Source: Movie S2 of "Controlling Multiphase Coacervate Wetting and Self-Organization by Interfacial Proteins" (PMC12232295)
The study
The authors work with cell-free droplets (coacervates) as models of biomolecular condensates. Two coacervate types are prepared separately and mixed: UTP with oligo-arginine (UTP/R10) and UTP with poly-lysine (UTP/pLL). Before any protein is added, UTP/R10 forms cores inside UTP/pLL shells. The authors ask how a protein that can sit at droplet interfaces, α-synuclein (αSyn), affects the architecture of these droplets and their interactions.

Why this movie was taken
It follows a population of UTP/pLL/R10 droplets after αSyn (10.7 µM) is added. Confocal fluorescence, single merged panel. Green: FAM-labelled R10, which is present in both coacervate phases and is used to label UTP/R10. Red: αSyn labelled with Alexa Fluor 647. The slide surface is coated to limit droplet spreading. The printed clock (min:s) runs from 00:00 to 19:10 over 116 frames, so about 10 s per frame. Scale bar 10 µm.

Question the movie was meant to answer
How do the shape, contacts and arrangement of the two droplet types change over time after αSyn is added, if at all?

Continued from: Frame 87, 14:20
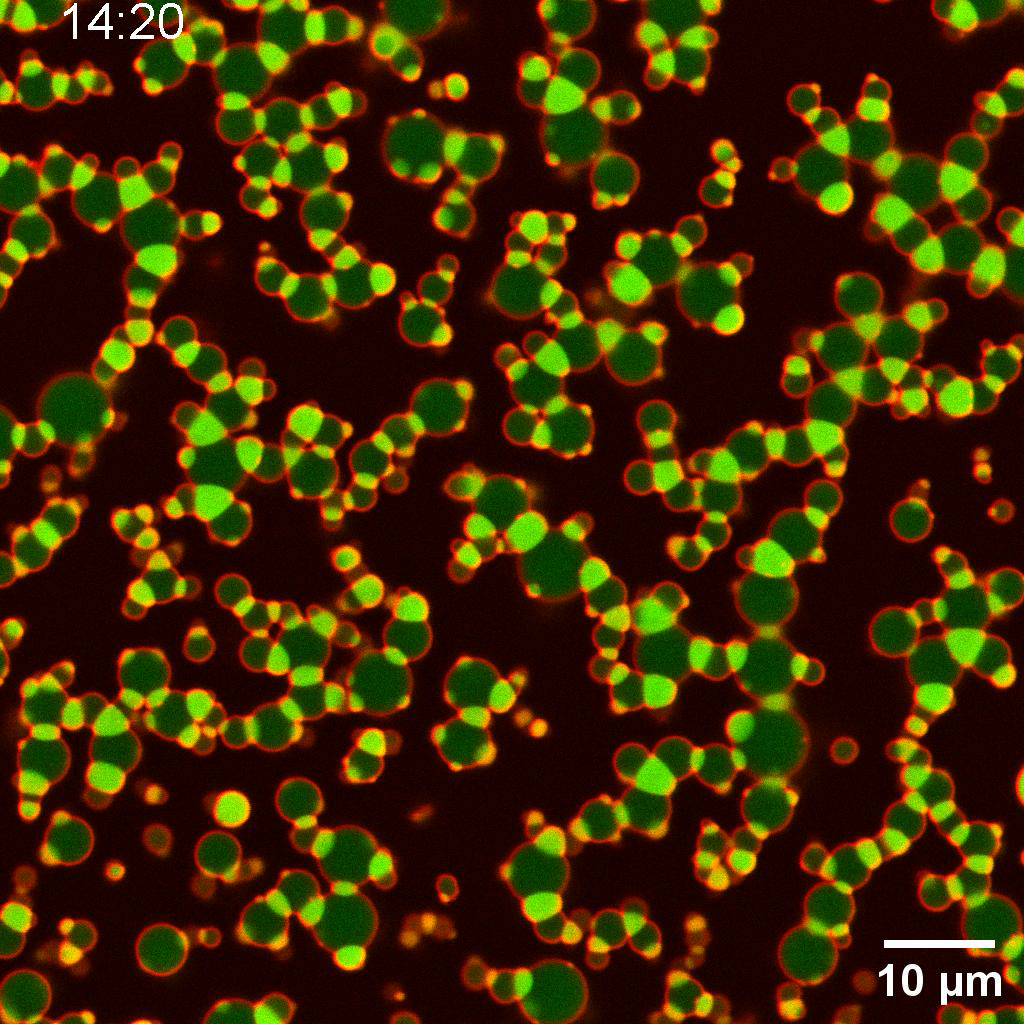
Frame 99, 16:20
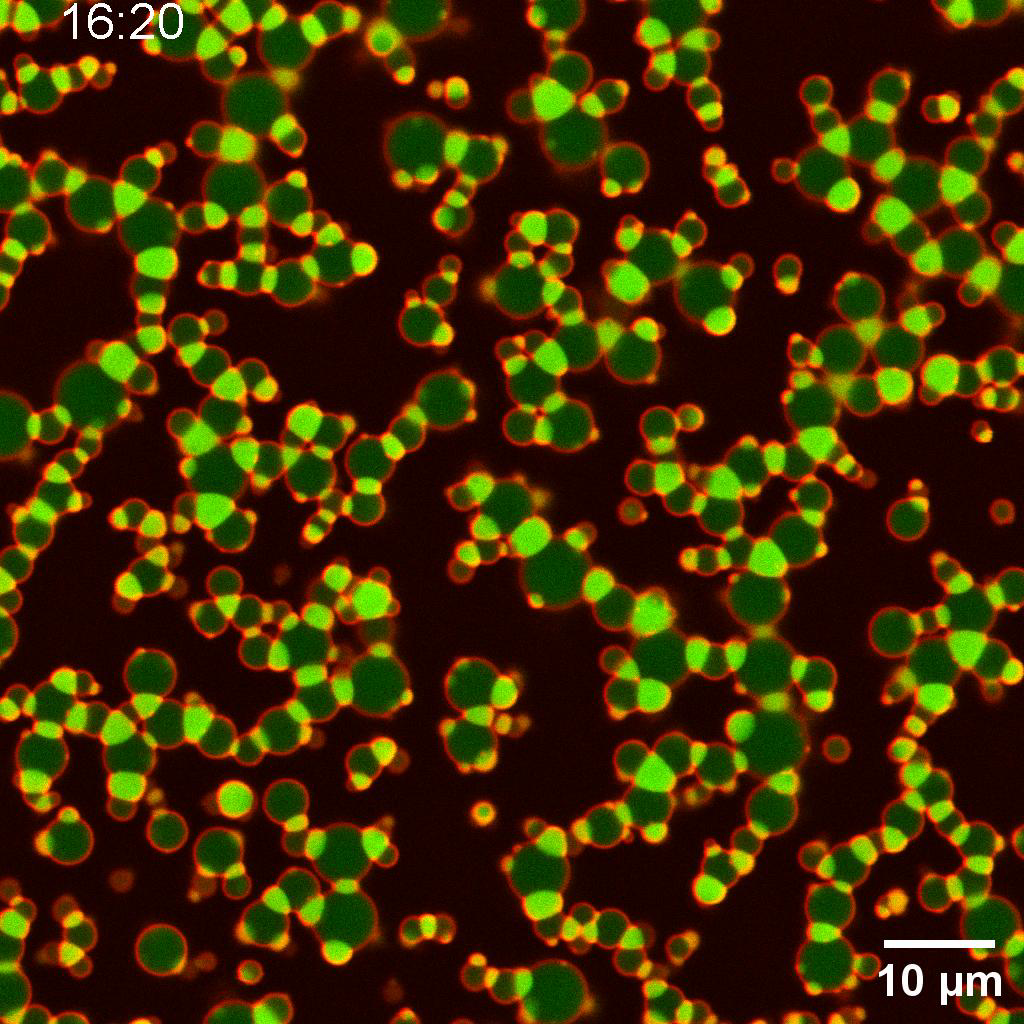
Like-phase fusion now reshapes whole networks, while linking continues. In one branched network, a cluster of smaller UTP/pLL droplets reorganises by 14:40 around larger UTP/pLL bodies, probably through coalescence. A side arm of the neighbouring network connects to it by about 15:20. Its curled tail then meets a short striped rod from the same network, closing a loop by 16:00.

A loop can also open. The ring on the formerly three-lobed droplet loses its thin striped side between 14:30 and 14:50: the small droplets withdraw toward the two UTP/R10 lobes, leaving a gap that persists. Capillary tension probably broke the thinnest strand.

UTP/R10 also coarsens where bends bring its domains together. Beside the large nearly bare UTP/pLL droplet, adjacent UTP/R10 domains become one broader node by 15:20. A capped droplet's cap and a neighbouring UTP/R10-rich segment also form a single large node by then. New links form too: a striped chain reaches that large UTP/pLL droplet by about 15:20.

αSyn still lines outer rims. The median in-plane area of a UTP/R10 domain is about 2.9 µm², against 2.5 µm² at the start, so interfacial tension probably drives local coarsening without collapsing the networks into large drops within these minutes.

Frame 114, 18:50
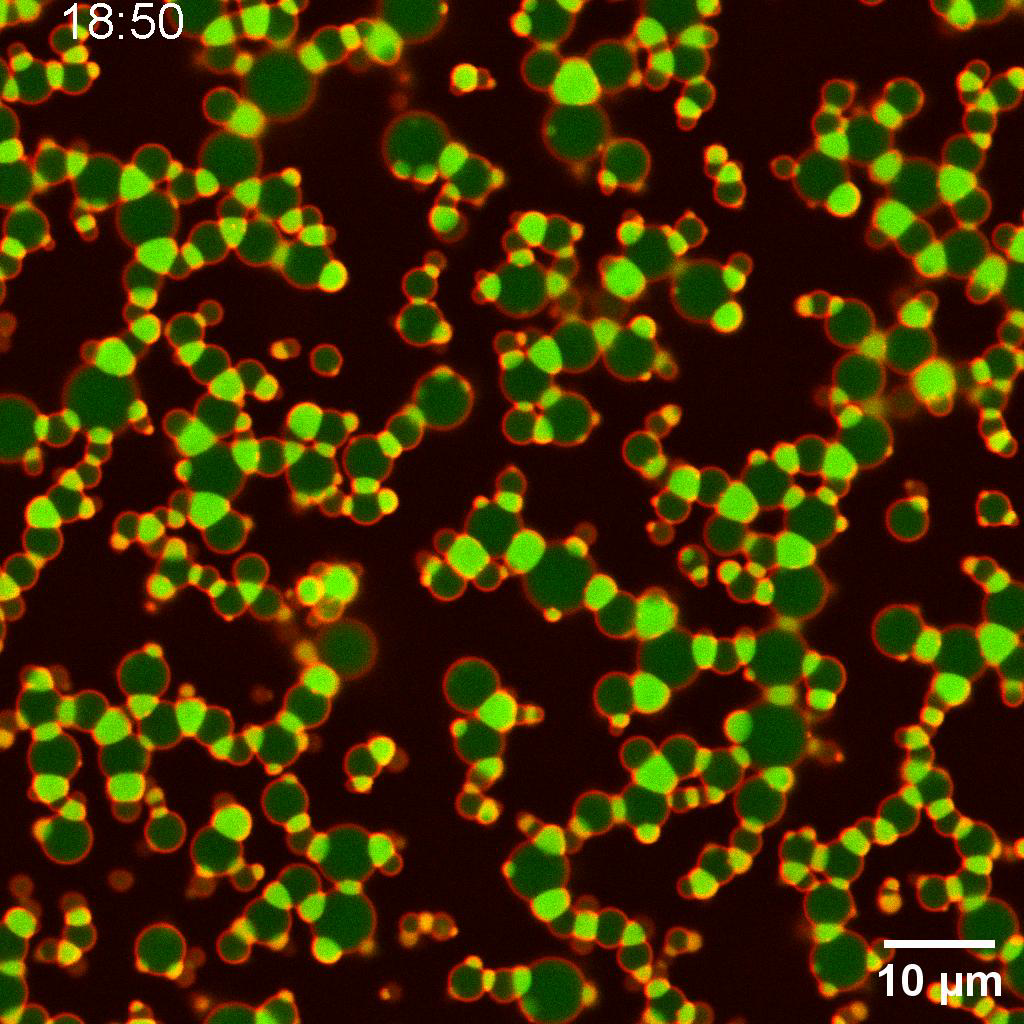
The networks keep coarsening internally while remaining alternating and open. At the ring-shaped network, two facing UTP/R10 bodies become one large node between 17:10 and 17:40, and the UTP/pLL droplets around it swing into a more extended arrangement. Merging like phases can therefore join and reshape assemblies. In the network below, two arms meet by 16:40 and stay closed as a compact loop. At the free upper end of the network that holds the formerly three-lobed droplet, two UTP/R10 domains fuse into one node of roughly their combined size by 18:20.

Rearrangement can also be sudden. The left-central branched network is intact and sharp at 18:40, but 10 s later its many-capped UTP/pLL hub is no longer seen, a large UTP/pLL droplet has shifted out of focus, and nearby UTP/R10 domains are displaced and gathered. A fold or fusion that released capillary strain is the likely cause.

The long-unpartnered UTP/R10-rich droplet finally caps a neighbouring UTP/pLL droplet, supporting the idea that it only lacked a complementary surface. αSyn still lines outer rims, and some nearly bare UTP/pLL droplets remain single.

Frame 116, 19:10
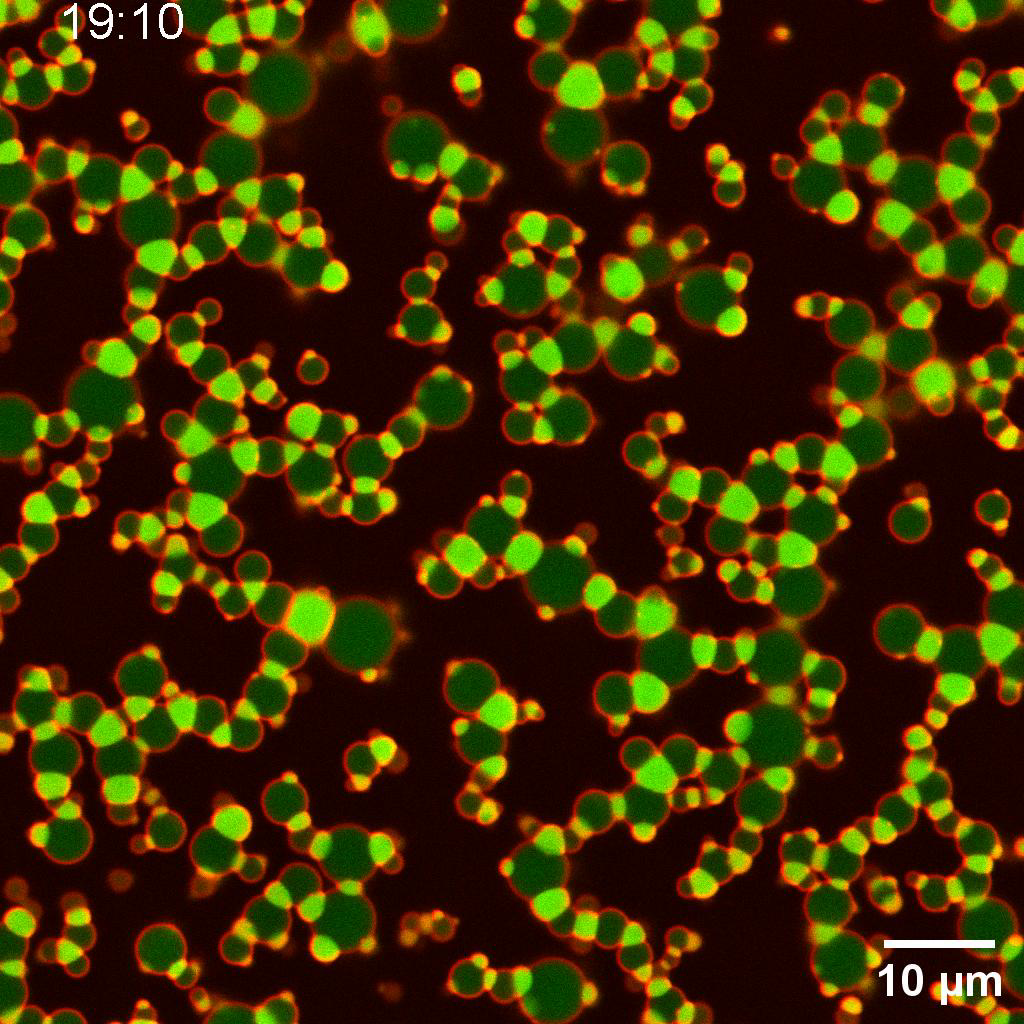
The left-central branched network completes the rearrangement that had blurred it at 18:50, and both phases have coalesced. By 19:00 its scattered UTP/R10 domains have been replaced by one large node, which wets a big UTP/pLL droplet and the end droplets of two arms. That UTP/pLL droplet is new: it is about 6 µm across, whereas the largest there was about 5 µm at 18:40, and its volume matches the pooled volume of that droplet and the two neighbours that have vanished. The earlier disorder was therefore probably a fold in which several lenses merged and let the UTP/pLL droplets they had separated fuse too. The change takes at most 20 s, so both phases are still fluid nearly 20 minutes after the start.

αSyn forms a bright line where the new node meets UTP/pLL, about as strong as the outer rims. It can therefore occupy this internal interface too, perhaps as surface film trapped or swept inward during the fusion.

Elsewhere, the beaded strand beside a large upper UTP/pLL droplet fades as its UTP/R10 end turns upright, and another UTP/pLL droplet blurs beside its neighbour. These links may have broken or tilted out of plane.

The movie ends with open, alternating, αSyn-rimmed networks that still coarsen locally, so they are probably slowly evolving rather than at equilibrium.

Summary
Two immiscible coacervates and the surrounding solution form a three-liquid system whose shape follows the balance of interfacial tensions. From 00:00, αSyn rims the outer surfaces, most strongly on UTP/R10. It is also enriched inside UTP/R10 and excluded from UTP/pLL. UTP/R10, recognised by concentrated FAM-R10, already sits as exposed caps, lobes and bridges on UTP/pLL droplets. αSyn probably stabilises this partial wetting by lowering the cost of contact with solution; engineered surfactant proteins lower condensate interfacial tension and slow fusion elsewhere [PMC12424167]. Exposed UTP/R10 then acts as adhesive: when it meets a second UTP/pLL surface, a lens joins the two.

Short alternating chains lengthen by 02:30, branch by 04:30 and form larger networks by 06:20. From about 08:20, joining is mostly between assemblies, and some close into rings or loops. About 115 separate objects become fewer than 30, while the median UTP/R10 domain grows only slightly. The phases remain fluid: like domains fuse, joints pivot, networks fold, as at 13:40, and one ring opens by 14:50. Near 19:00, UTP/R10 domains and UTP/pLL droplets of one network fuse within 20 s. Yet at 19:10 the networks are still open, alternating and αSyn-rimmed, with local coarsening rather than collapse into a few large drops.

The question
After αSyn addition, the droplets link through UTP/R10 lenses into chains and then branched networks, while the two phases stay distinct and alternate. Individual UTP/pLL droplets stay mostly rounded, with flattened or curved contacts at the lenses; like domains sometimes merge.

The movie answers the question of change over time clearly. Frame 00:00 shows capped droplets and short chains, 06:20 and 10:10 show growing networks, and 16:20 and 19:10 show extended ones with larger nodes. It answers αSyn's causal role only partly. It starts after the droplets have changed from core-shell and has no protein-free control. The authors' companion movie does record that switch, with cores emerging within 2 to 3 min of αSyn arriving at the shells. Settling also raises encounters: droplets cover about 22% of the field at first and 48% at the end.

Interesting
First, UTP/R10 caps seem to set each droplet's valence. Many-capped droplets become hubs, while several nearly bare ones stay single until a capped partner arrives. I am fairly confident of the association. Varying the UTP/R10 fraction and counting caps against partners would test it.

Second, αSyn's place at the UTP/R10–UTP/pLL boundary changes. At 00:00 its signal there is only a step between an αSyn-rich and an αSyn-poor phase. By the end a slight peak appears on average, and the node formed near 19:00 carries a line as bright as the outer rims. αSyn may be trapped there when surfaces join, or may slowly move there through UTP/R10. The bright line is clear, the average peak is weak, and the route is a guess. Fast imaging of αSyn at a forming contact, with photobleaching of rims and joints, would test it.

Third, fusion is selective: UTP/R10 can form a shared node within about 10 s, yet large lobes on one droplet stay apart for minutes. Separation by UTP/pLL, or an αSyn barrier, could explain this; I favour geometry, with moderate confidence. Pushing like droplets together with optical tweezers at several αSyn doses would separate these.

